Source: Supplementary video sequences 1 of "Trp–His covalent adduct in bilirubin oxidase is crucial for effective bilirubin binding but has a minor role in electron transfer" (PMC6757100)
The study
The authors use crystal structures, point mutants and enzyme kinetics to examine how substrates bind and are oxidised near the enzyme's type 1 copper, where Trp396 is covalently linked to the copper-coordinating His398.

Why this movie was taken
Before freezing for X-ray data collection, protein crystals were soaked in reservoir solution with 10 mM potassium ferrocyanide (a substrate) and cryoprotectant; the stated soak is 90 seconds. The movie shows a crystal in a drop, in a single colour light-microscope view; there are no cells and no added dye. By its number this is probably the wild-type enzyme rather than the W396A mutant, but the caption does not say. The type 1 copper gives the enzyme its blue colour (absorption near 600 nm) when oxidised; ferrocyanide solution is pale yellow and its product, ferricyanide, a darker yellow. Time per frame, playback speed and scale are not given.

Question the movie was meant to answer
Does the appearance of the crystal or the surrounding solution change during the soak with substrate, and if so how and when?

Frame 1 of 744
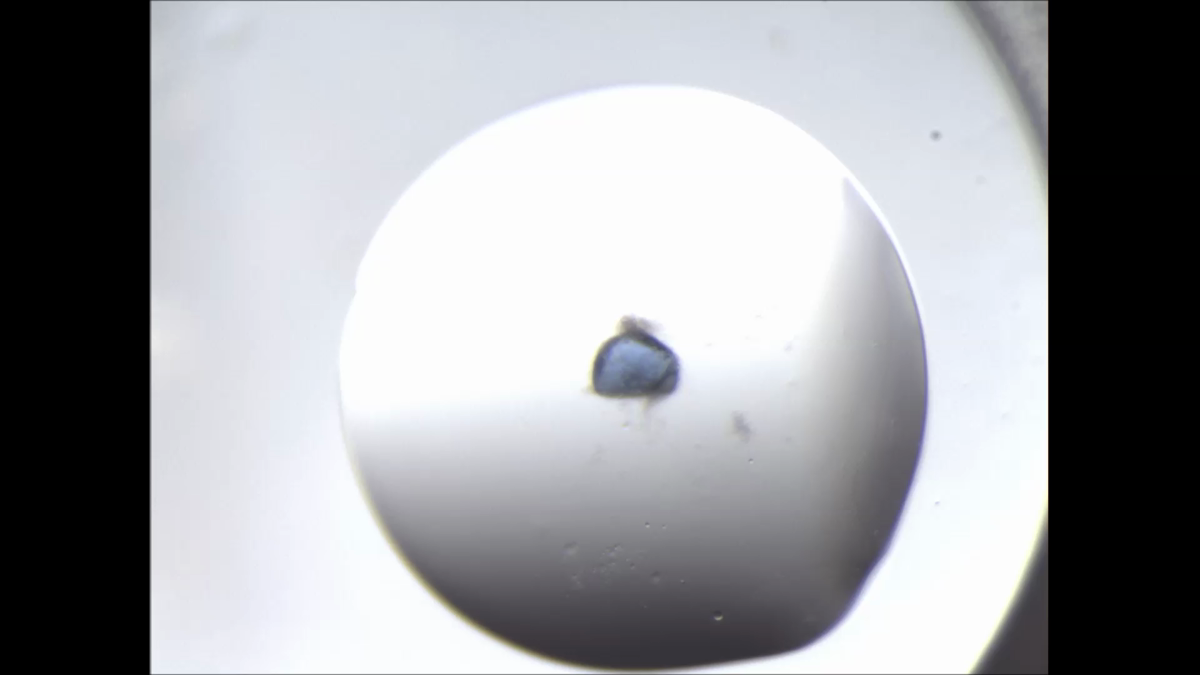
The protein in this drop is bilirubin oxidase, a multicopper oxidase packed into a single crystal. From other work, its type 1 copper takes electrons one at a time from a substrate near the protein surface and passes them through the protein to a cluster of three coppers, where four electrons reduce O2 to water. Trp396, linked to the copper ligand His398, lies beside the entry site. Because protein crystals are threaded with solvent channels, ferrocyanide should be able to diffuse in and react with enzyme held in the lattice.

The soak therefore sets two rates against each other: reduction by ferrocyanide should bleach the type 1 copper, while oxygen should reoxidise it and restore its absorption. Ferricyanide leaving the crystal would deepen the yellow of the liquid.

At this point, the crystal still has the strong visible absorption expected of oxidised type 1 copper across its body, so much of the enzyme is probably in its resting state. Its edges are sharp, with some loose material attached, probably protein aggregate or crystal fragments. The surrounding liquid shows no clear yellow; the drop's dark side is refraction at its curved surface. The frame alone cannot tell whether ferrocyanide is already present, since a thin layer at 10 mM would be very pale.

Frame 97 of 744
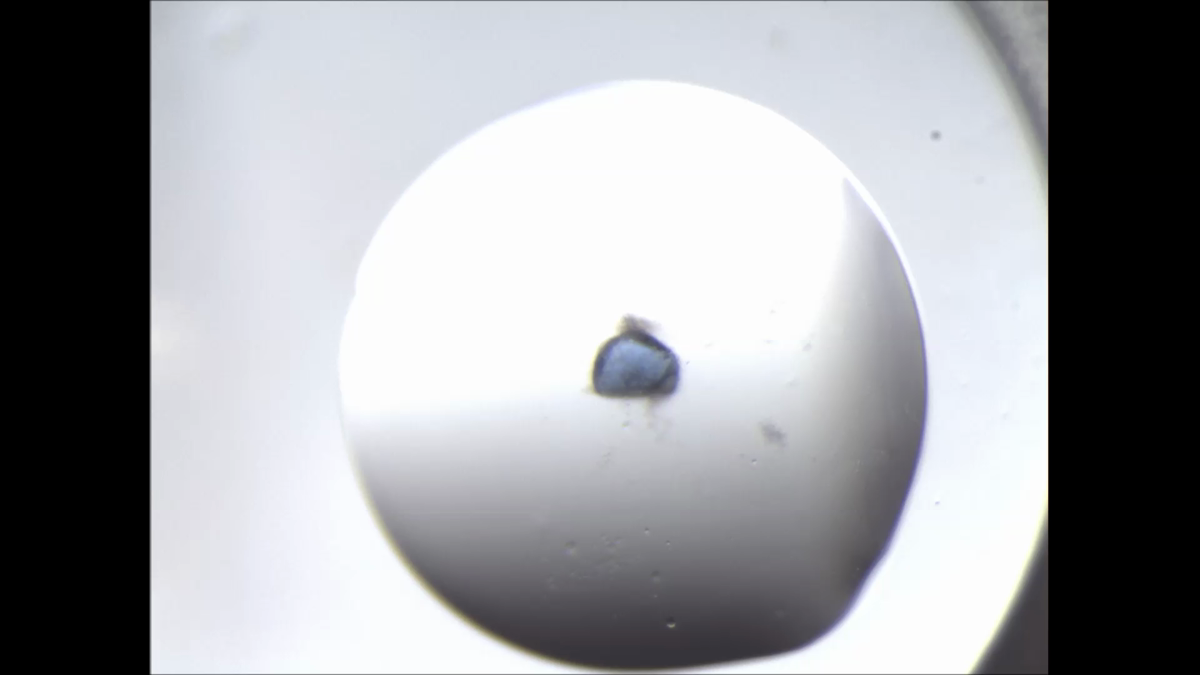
The enzyme in the crystal stays largely oxidised over this interval: the type 1 copper absorption persists across the crystal body, with no pale rim or front moving inward, and the liquid around it shows no ferricyanide tint. Either substrate has not yet reached the crystal, or it is present and the copper is being reoxidised by O2 as fast as it is reduced; these frames cannot separate the two. If ferrocyanide were reducing the enzyme faster than oxygen could restore it, I would expect bleaching to begin at the outer layers, where substrate enters the solvent channels first.

The crystal also holds its outline, with no cracking or dissolving, so the lattice is tolerating its surroundings so far. Suspended particles drift steadily past while the crystal stays put, so the liquid is flowing slowly, which would help renew substrate and oxygen at its surface and carry any product away.

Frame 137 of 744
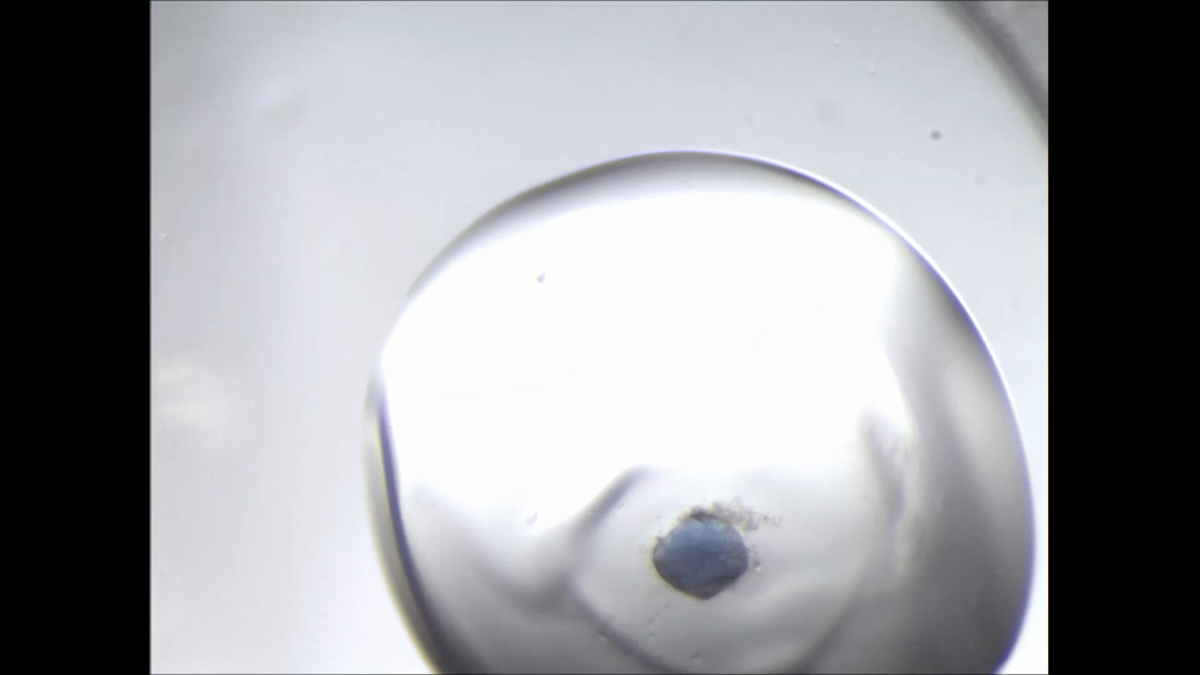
The enzyme has probably just met its substrate: a blurred instrument, most likely a pipette tip, comes over the drop, and afterwards the drop is broader, shifted and streaked with folds of liquid that have not yet blended. Such streaks fit a new solution of different refractive index, as ferrocyanide with cryoprotectant would be, though the frames cannot identify it. If so, the persistent absorption I noted earlier was simply resting enzyme, not turnover balanced by O2.

The type 1 copper remains oxidised through most of the crystal, which is still strongly absorbing with no pale rim. It looks somewhat deeper, but the inflow has carried and turned it, so a changed light path is a likelier cause than redox chemistry. The lattice survives the jolt without visible cracking, while loose aggregate trails from one side. Ferrocyanide must now diffuse through the solvent channels, which in protein crystals commonly takes seconds or longer, so any bleaching should follow.

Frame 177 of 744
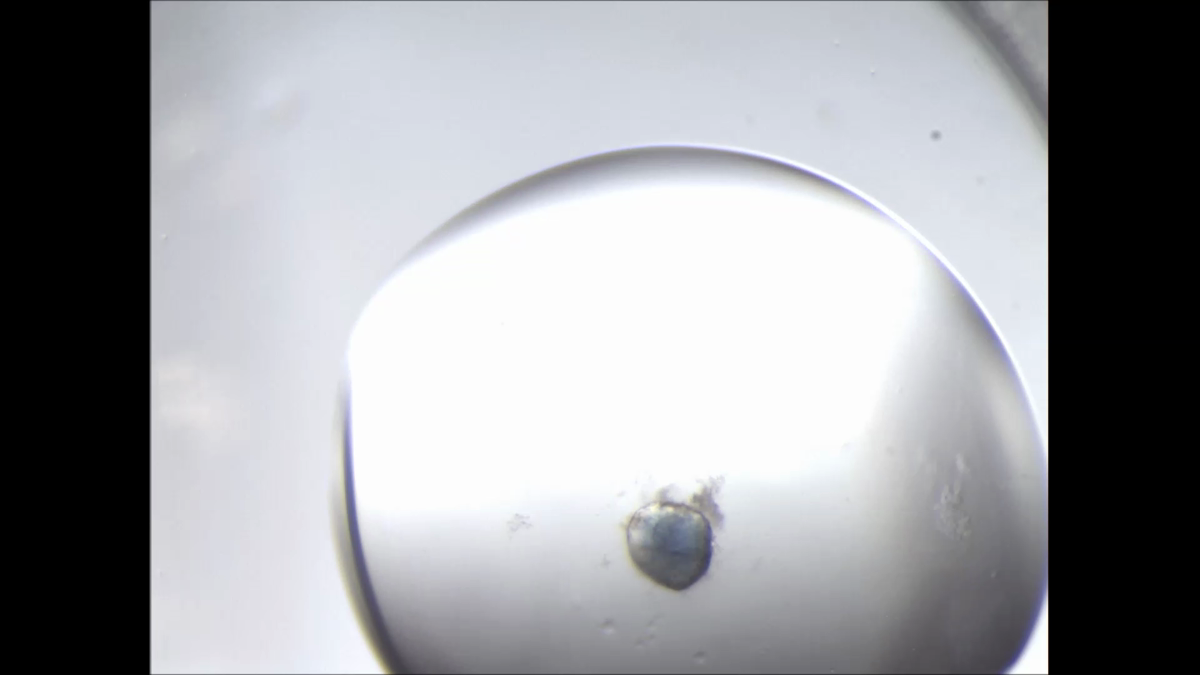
The enzyme is probably starting to lose its oxidised type 1 copper in the outer parts of the crystal. The strong absorption that filled the crystal at the start of this interval is now weaker, with paler, greyish flanks and the deepest colour left toward the middle. Ferrocyanide entering from the surface and reducing copper faster than O2 restores it would give this pattern.

The largest step is ambiguous, because it comes as the crystal turns to show a different face, so a shorter light path through thin edges, or orientation-dependent absorption by aligned coppers, could explain much of it. After that the crystal lies almost still, yet its flanks and lower part keep losing absorption while the middle holds its own. Geometry cannot easily explain that second loss, so it is the first good sign of redox chemistry. The new face also shows a rounded outline inside the crystal, off-centre, which encloses the deepest colour and is probably a step in thickness, a second surface or an inclusion.

The liquid folds have blended away, so the crystal now probably sits in nearly uniform solution. The arriving solution has brought no visible yellow of its own, and the lattice has not visibly cracked or dissolved.

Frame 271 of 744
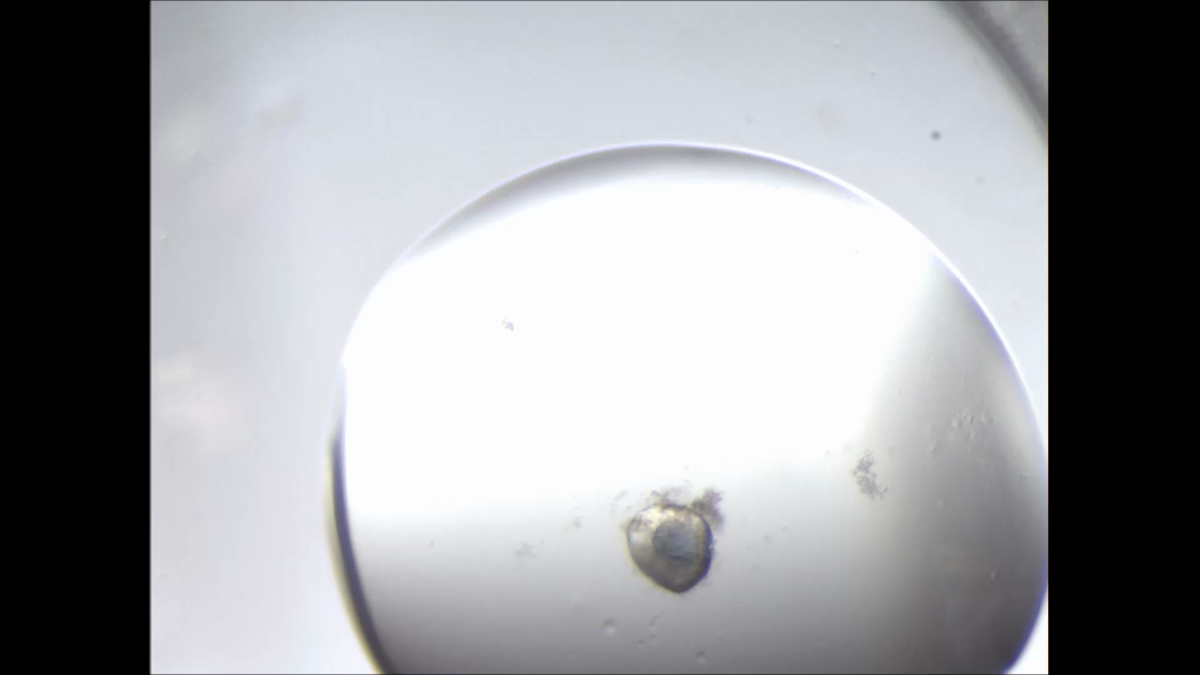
The enzyme is now losing its oxidised type 1 copper from the outside inward. The crystal lies almost still while the strongly absorbing region contracts gradually, to less than half its area, and the centre also fades, by a little over a third. A fixed crystal losing colour this steadily points to reduction rather than rotation.

A shrinking core is expected when ferrocyanide reacts quickly as it diffuses through the solvent channels. Another enzyme crystal holds about 15 mM protein, and its substrate diffuses some twelve times more slowly in the lattice than in water (PMC8562667). If this lattice is similar, its four coppers per molecule could take up more electrons than 10 mM ferrocyanide supplies in an equal volume, so the outer layers would slow the front. Air-saturated water holds only about 0.25 mM O2, so oxygen probably cannot keep the outer coppers oxidised.

The remaining colour now lies mostly within the rounded outline seen when this face first came into view. That outline has not moved, so the core's sharp edge is probably a fixed structure that the front has reached, perhaps where the protein is thicker, rather than the front itself.

The bleached shell has taken on a yellowish cast, which could be ferricyanide held in the lattice, although entering ferrocyanide may contribute. The surrounding liquid shows no clear tint, and the crystal keeps its outline.

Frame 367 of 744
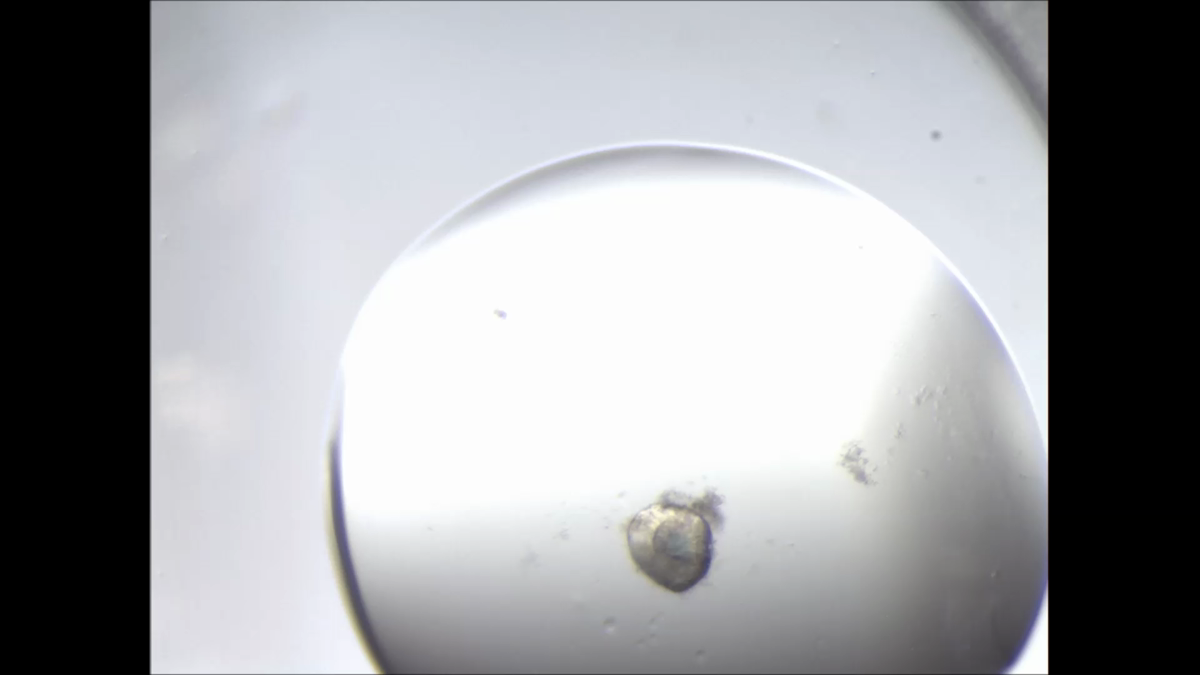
The reduction front keeps moving inward, and the last reserve of oxidised type 1 copper is running down. With the crystal lying still, the absorbing core shrinks gradually and turns from clearly coloured to a weak grey-green, losing about a third of the red absorption it had at the start of the interval. The colour now withdraws inside the fixed rounded outline, so a true front is moving even though the outline is not.

A single process could explain both changes. As ferrocyanide consumes the core from all sides, light crosses less oxidised enzyme, and it also passes through more of the yellowish shell above and below. Partial reduction within the core could add to the fading. The core probably survives because ferrocyanide has yet to reach its enzyme in sufficient amounts, rather than because O2 is protecting it.

The outer shell shows no return of type 1 absorption, so O2 entering from the drop is not visibly reoxidising it. The liquid is also changing: the shaded parts of the drop have warmed very slightly, by about 1%, while the field outside the drop has not. Ferricyanide escaping from the crystal would do this, although the change is evenly spread rather than centred on it. The crystal's outline is unchanged, so reduction has not visibly disrupted the lattice.

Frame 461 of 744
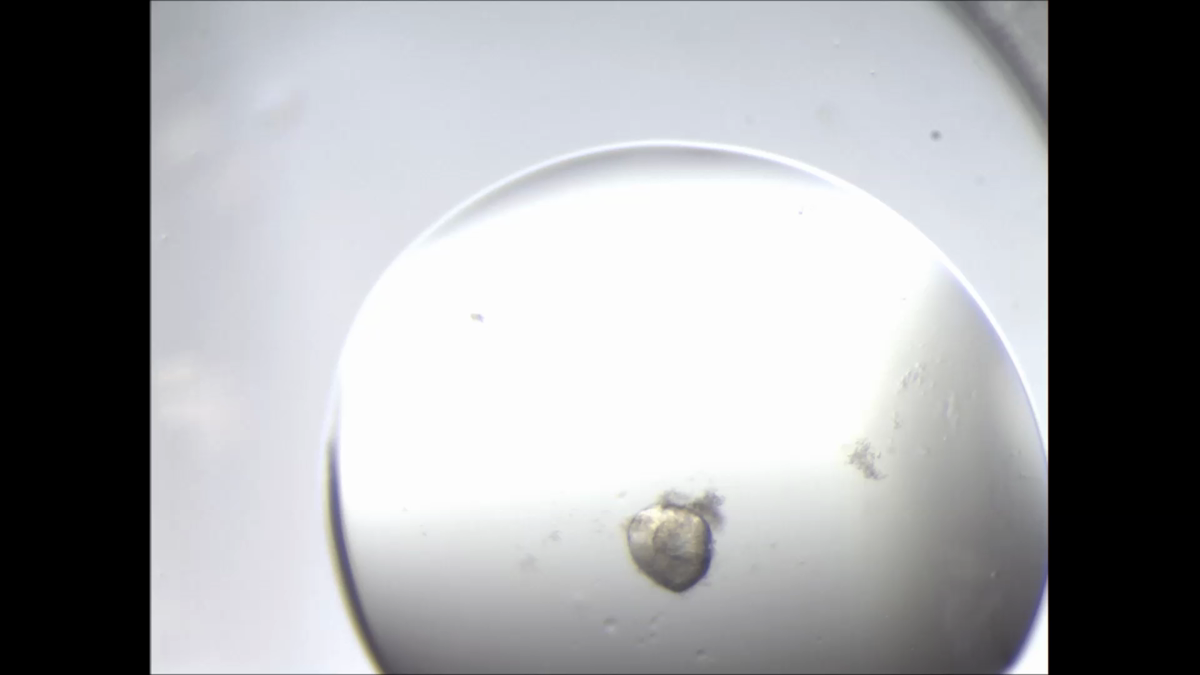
The enzyme loses most of its last visible reserve of oxidised type 1 copper in this interval. The weak grey-green in the core fades by a little over half, faster in the first half, until the core nearly matches the yellow-brown shell; a trace of extra red absorption remains at its centre. With the crystal lying still, ferrocyanide reaching the deepest enzyme and delivering electrons faster than O2 removes them remains the best explanation.

The rounded outline stays where it was, at the same size, as the colour inside it goes. That supports a fixed surface or thickness feature, and thicker protein there could have stayed coloured longest, because ferrocyanide has farther to diffuse and light crosses more enzyme.

Reduced type 1 copper is nearly colourless, so the remaining yellow probably comes from ferricyanide held in the lattice, with some ferrocyanide. The liquid keeps warming at the same slow pace across the whole drop, while the field outside it stays constant, so this is not a camera drift. Because the inflow had already mixed before this warming developed, slow release of ferricyanide into a stirred drop is a better explanation than the arrival of pale ferrocyanide. The crystal keeps its outline.

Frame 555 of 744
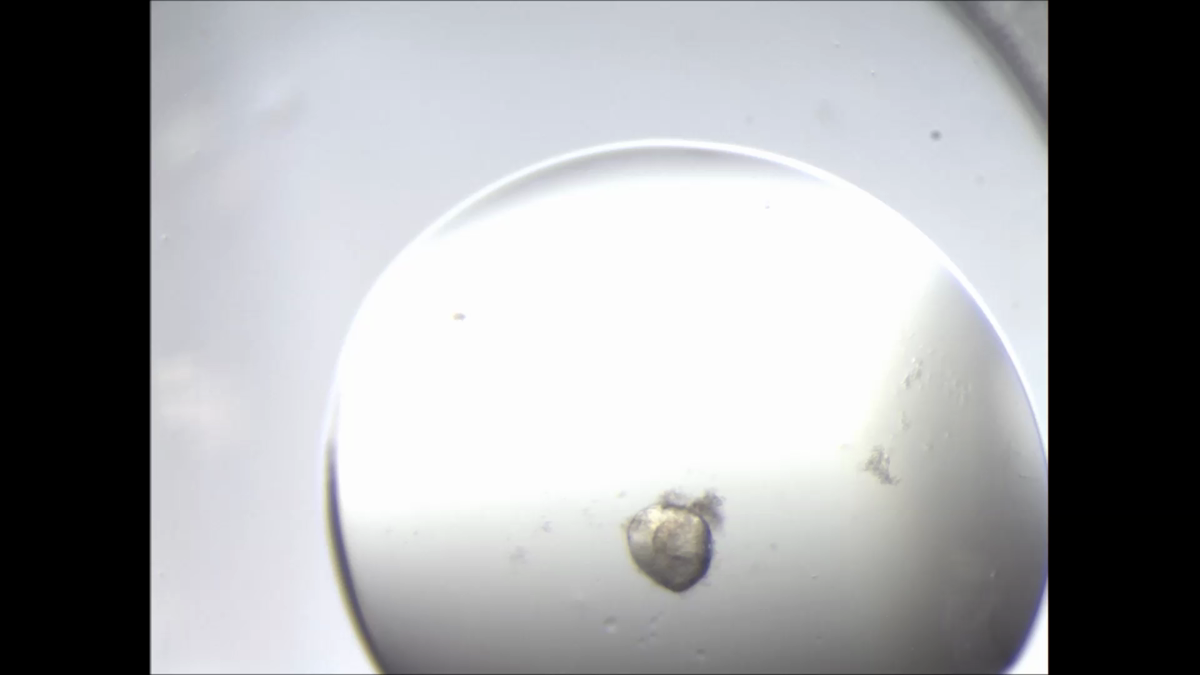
The enzyme gives up its last trace of visibly oxidised type 1 copper early in this interval and then settles into a mostly reduced state. The faint extra absorption at the core's centre falls to almost nothing, leaving core and shell the same yellow-brown, and no strong absorption returns either at the surface, where O2 enters, or in the core. Electron supply from ferrocyanide therefore appears to outpace reoxidation by O2.

Catalysis has probably not stopped. The liquid keeps turning faintly yellower throughout the drop, at about the pace it had while the crystal was bleaching, and the field outside does not change. A single discharge of the coppers would make a limited amount of ferricyanide, so continued yellowing suggests slow turnover, limited by oxygen, with little oxidised type 1 copper present at any moment. Delayed escape of ferricyanide from the lattice, enzyme dissolved in the drop, or evaporation could also contribute, and the movie cannot separate them.

Drifting particles show that the liquid still moves, which fits a tint spread evenly rather than as a halo around the crystal. The crystal's lasting yellow could likewise be ferricyanide bound in the lattice or replaced by turnover. The rounded inner outline and the crystal's edges are unchanged, supporting a fixed feature and an intact lattice.

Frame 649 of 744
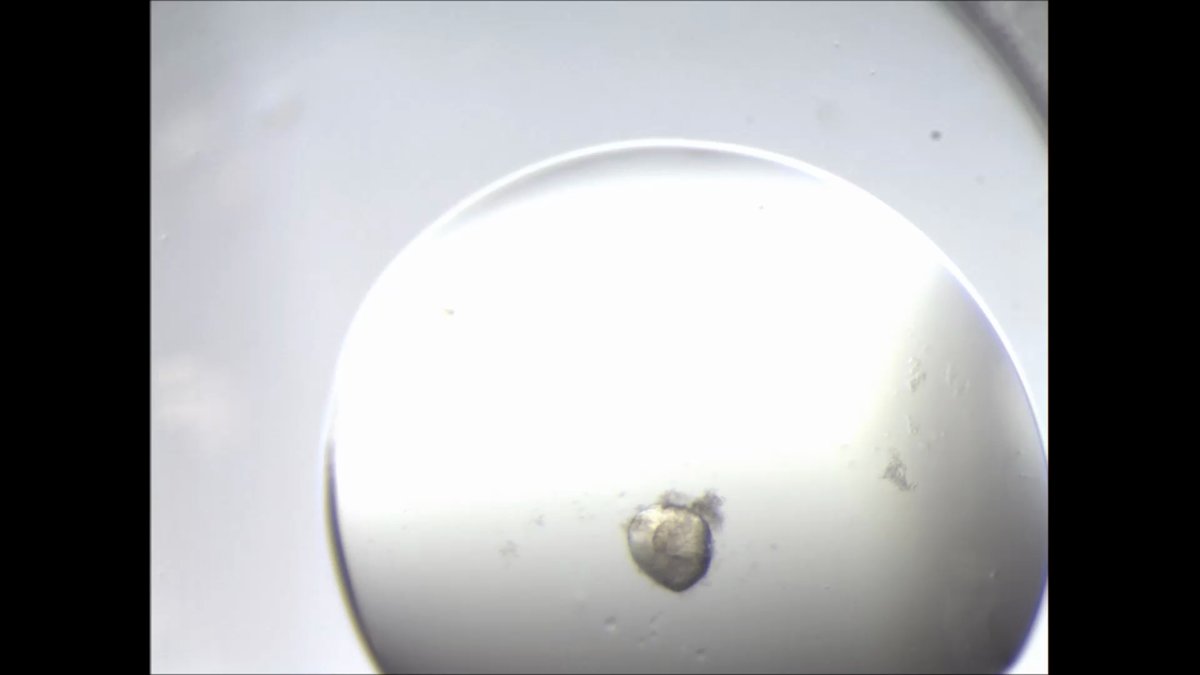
The enzyme stays in the state it had reached, with no visible return of type 1 copper absorption at the crystal's rim or in its former core. Ferrocyanide still seems to supply electrons faster than O2 removes them, and the substrate shows no sign of running out. That is plausible if the drop holds far more ferrocyanide than the small crystal can use.

The crystal's own yellow-brown is now nearly steady, so ferricyanide and ferrocyanide in the lattice are probably close to a balance of entry, reaction and escape. The liquid is not steady: its faint yellow goes on increasing, a little more slowly than before, with the field outside the drop unchanged. Since the coppers' visible stored oxidation is spent, this favours slow continuing turnover, in which O2 takes electrons from the enzyme and ferricyanide leaves the lattice. The tint does not centre on the crystal, so mixing must keep pace with release, or some of it is made elsewhere, by dissolved enzyme for example.

Loose aggregates on opposite sides drift slowly apart, toward the drop's margins, perhaps carried by evaporation-driven flow, though the drop's upper edge does not visibly retreat. The crystal stays put with its edges intact, so the lattice still shows no visible damage.

